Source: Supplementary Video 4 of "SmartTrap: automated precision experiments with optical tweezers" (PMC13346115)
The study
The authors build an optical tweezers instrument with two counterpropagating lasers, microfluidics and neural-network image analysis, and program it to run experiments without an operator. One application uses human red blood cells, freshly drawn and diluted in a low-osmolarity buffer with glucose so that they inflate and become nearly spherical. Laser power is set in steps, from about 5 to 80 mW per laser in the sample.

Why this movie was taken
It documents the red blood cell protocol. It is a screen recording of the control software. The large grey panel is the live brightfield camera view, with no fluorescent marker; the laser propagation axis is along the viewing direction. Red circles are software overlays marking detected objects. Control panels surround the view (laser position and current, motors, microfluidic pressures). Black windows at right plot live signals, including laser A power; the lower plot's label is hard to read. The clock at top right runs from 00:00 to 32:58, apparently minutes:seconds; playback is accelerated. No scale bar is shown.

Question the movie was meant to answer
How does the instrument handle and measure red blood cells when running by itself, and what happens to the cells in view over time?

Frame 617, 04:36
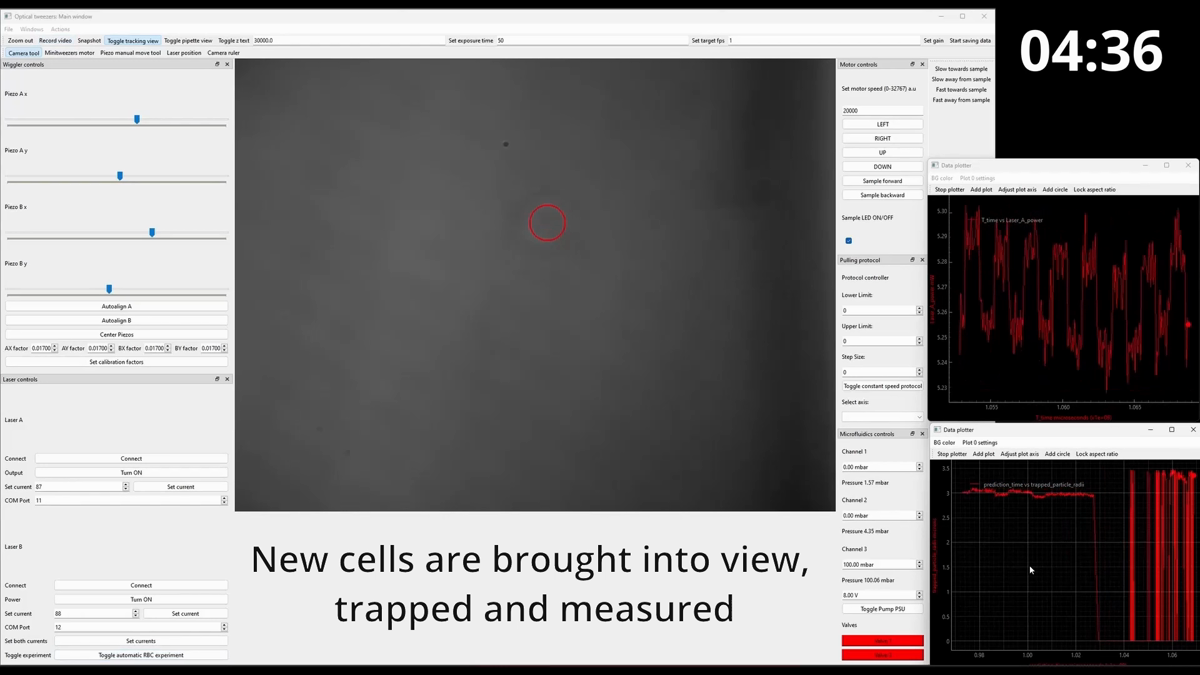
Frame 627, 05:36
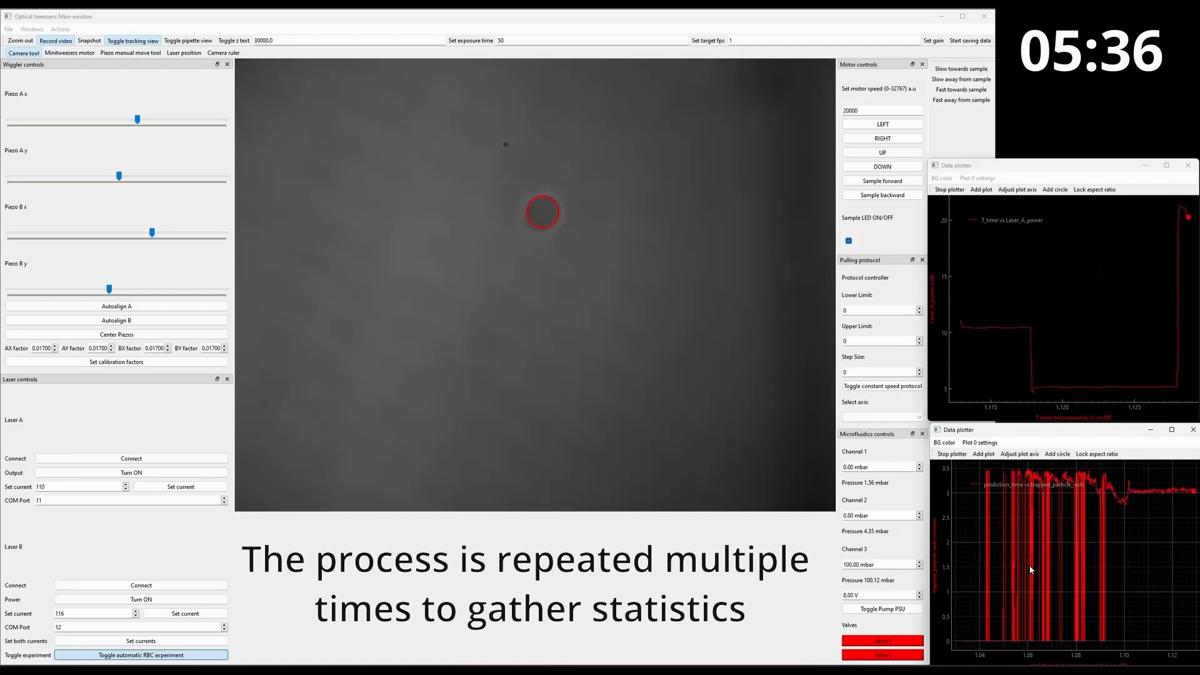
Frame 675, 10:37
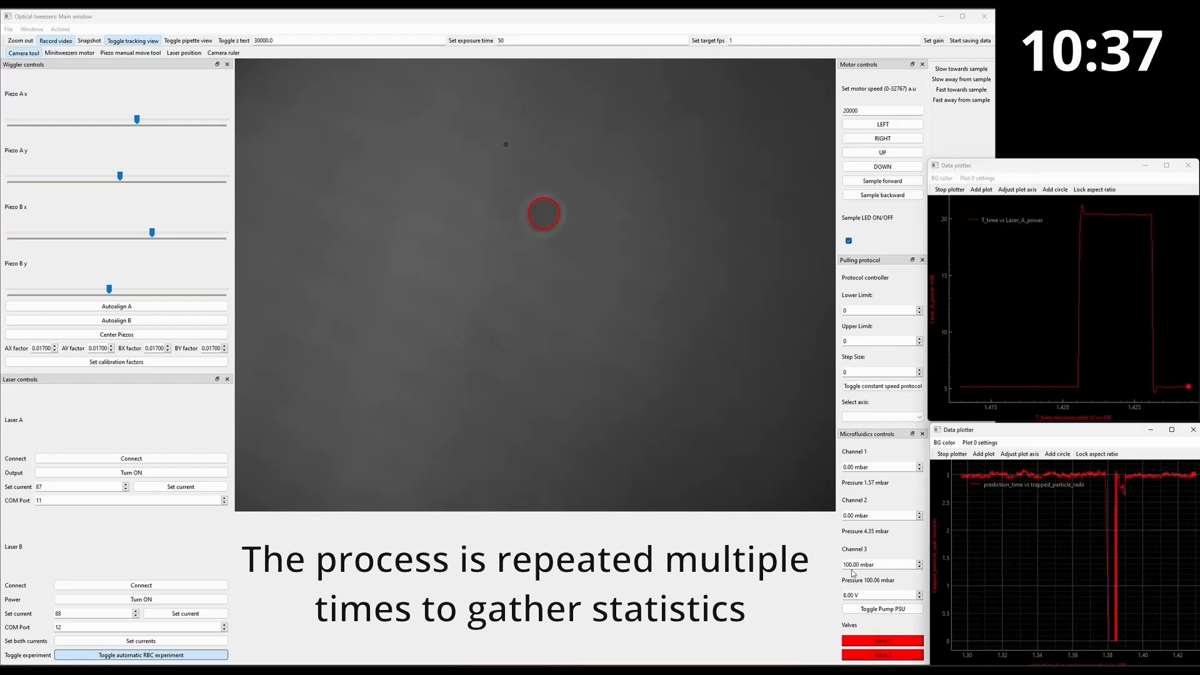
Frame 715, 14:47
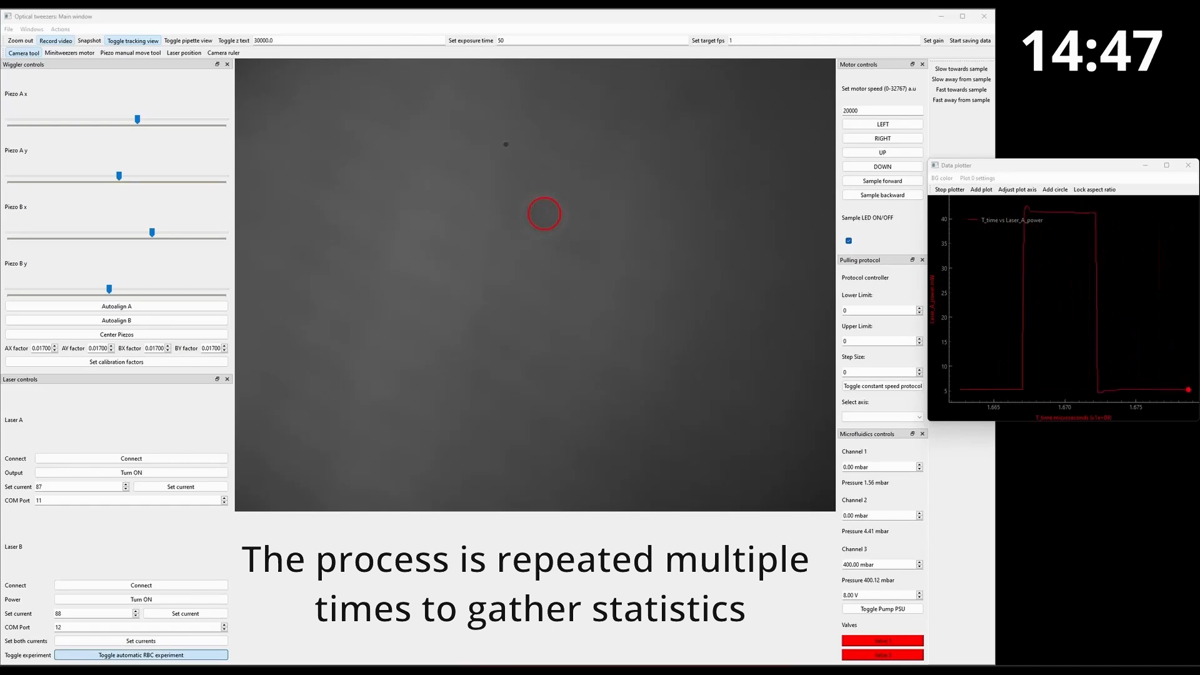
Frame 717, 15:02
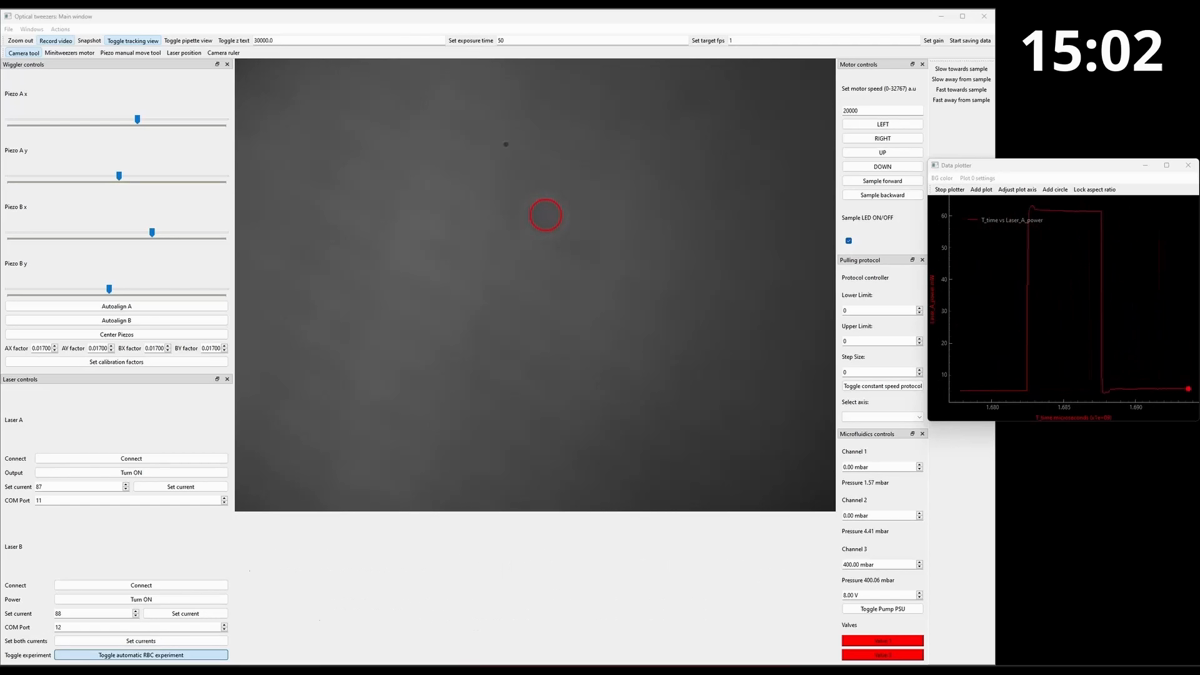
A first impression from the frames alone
Some red cells stay narrower after strong pulls while others recover fully. The second cell recovers from 2.91 only to about 2.96 µm after 82 mW. The fifth stays 4-5% narrower, the 26:28 cell about 5% and the last about 3%. The first and third cells return to rest under the same protocol. Brief spectrin deformation should recoil within a fraction of a second, but these sets last through rests of several to about twenty seconds. Skeletal remodelling or creep, loss of water or ions under load, and a lasting axial shift out of focus would all give this outline. The first two would mean that the ladder of pulls alters the cell it is measuring.

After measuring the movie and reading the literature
Some trapped red cells read narrower after pulls
In 4 of 10 red cells followed through a series of stronger laser pulls the software's resting width ends 2-5% narrower, while the others end unchanged or slightly wider, and the movie cannot tell lasting change in the cell from a small shift in focus.

Not testable here: cell volume, length along the beam, axial position, or a rigid bead on the same power ladder. The cause therefore stays open.

What is seen. The instrument rests a swollen red cell at about 5 mW and pulls it for about 5 s at 10, 20, 40, 60 and 80 mW. Of 10 ladders compared at rest, 4 end 2-5% narrower and 6 end unchanged or slightly wider. The first reader's numbers for the second, fifth and 25:03 cells are right; the last cell's change, about 2%, is small against circle scatter of about 1%. The third cell ends 1.5% wider.

Two cells link the loss to strong pulls. The second cell recovers fully across 40 and 60 mW but drops 0.044 um across 80 mW and stays there; sham steps in its quiet baseline have SD 0.008 um. The 25:03 cell is unchanged at rest after 40 mW, narrower after 60 and narrower again after 80, and the bright halo outside the drawn circle shrinks with it. These count for the first reader.

Other measurements count against a simple set. Nearly half of the second cell's loss, 0.051 of 0.108 um, came during rests. The third cell narrows reversibly as much or more and recovers. The fifth cell reads the same at 60, 80 and 5 mW, as if the detector had jumped once. The detector's box on 1 rigid bead moved through focus varies from 102 to 128 pixels, and settling cells read 2.7 to 3.4 um. The laser foci are about 3 um apart in these runs, so a cell may shift along the beam (inference).

The focus reading has its own trouble. Before any pull, the second cell's halo drifted by 1.2 pixels while its radius stayed put. The halo barely responds to clear narrowing at 80 mW, so its stillness in the fifth cell proves little.

I put focus shift at about 40%, lasting change caused by pulls at 30%, light-driven shrinkage at 20% and detector jumps at 10%. Shrinkage and stiffening of red cells in near-infrared traps are known (PMC6722566); slow recovery after release from a constriction needed about three minutes of loading in one study (PMC5324053).

The paper does not report return to rest in the passages read. Fig. 5 normalises to 5 mW without saying which recording, and measures area by another method. If real, this is a new case of known trap effects. The modest lesson is to refer each pull to the rest just before it.

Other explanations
1. Lasting change caused by the pulls themselves: skeletal creep/set, or water and ion loss from tensed, swollen cells (about 30%). For: power-ordered loss in the 25:03 cell and the 80 mW step in the second (2 of 10 cells with pull-linked timing; the fifth drops at 60 mW, but does not recoil at all). Buffer is 0.4x PBS, so a near-sphere must stretch its membrane. Against: 6 of 10 cells do not narrow under the same ladder; the third strains as much as the second or more and recovers; Ito et al. find slow recovery only beyond about 180 s loading, pulses here last about 5 s.
2. Light-driven shrinkage or stiffening at 808 nm (about 20%). For: 808 nm lasers; a review describes shrinkage at 785 nm, 9 mW, and elasticity loss at 10 mW in 1-2 min; it could continue in 5 mW rests. Against: most cells with equal exposure do not narrow.
3. Detector box jumps or coarse circle drawing (about 10%). For: the fifth cell falls in one jump and reads the same at 60, 80 and 5 mW. Against: trace noise in the second cell is 0.003-0.01 um.

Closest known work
NEAREST: PMC6722566 (review, passages opened): red cells in near-infrared traps shrink at 785 nm/9 mW and lose elasticity at 10 mW; single traps, long exposure, no pull-and-rest ladder. 
PMC5324053 (passages opened): shape recovery after constriction; slow (about 10 s) only after loading above about 180 s; different load.
PMC5909407 (passages opened): cyclic electrodeformation with viscoplastic response; no noticeable plastic deformation at first, permanent damage after 180 cycles; isotonic buffer.
PMC13406642 (review, passages opened): no passage found on incomplete recovery.
PMC10220081, PMC6033869: listings only, not opened.
LEFT AS NEW: only that, in swollen cells in a dual-beam 808 nm trap, resting width read after brief pulls differs from cell to cell, 4 of 10 narrower; its reality is unproven.

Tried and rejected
Calling it an artefact outright: dropped after the added tests, because 2 cells lose width in step with strong pulls. 'Narrowing of the 25:03 cell began before the strong pulls': wrong for radius and halo; only the core darkening is gradual. Core darkness as a focus gauge: the core darkens in narrowing and non-narrowing cells alike, with frame scatter, so it decides nothing. Halo as an independent edge: too insensitive. Zero crossing of the profile and blue channel: contaminated by the red overlay. Pulse-by-pulse split in the other three traced cells: first cell has no set (-0.016 um over the part tested); third cell's settling gives large opposite steps and rests (+0.111, -0.080), so its split is unreliable; fourth cell's fitted pulse phase was ambiguous (its first window falls in settling). Automatic axis calibration for frames 667 and 675 failed; the fourth cell was redone by hand. No trace on screen for the fifth cell's strong pulls or later cells.

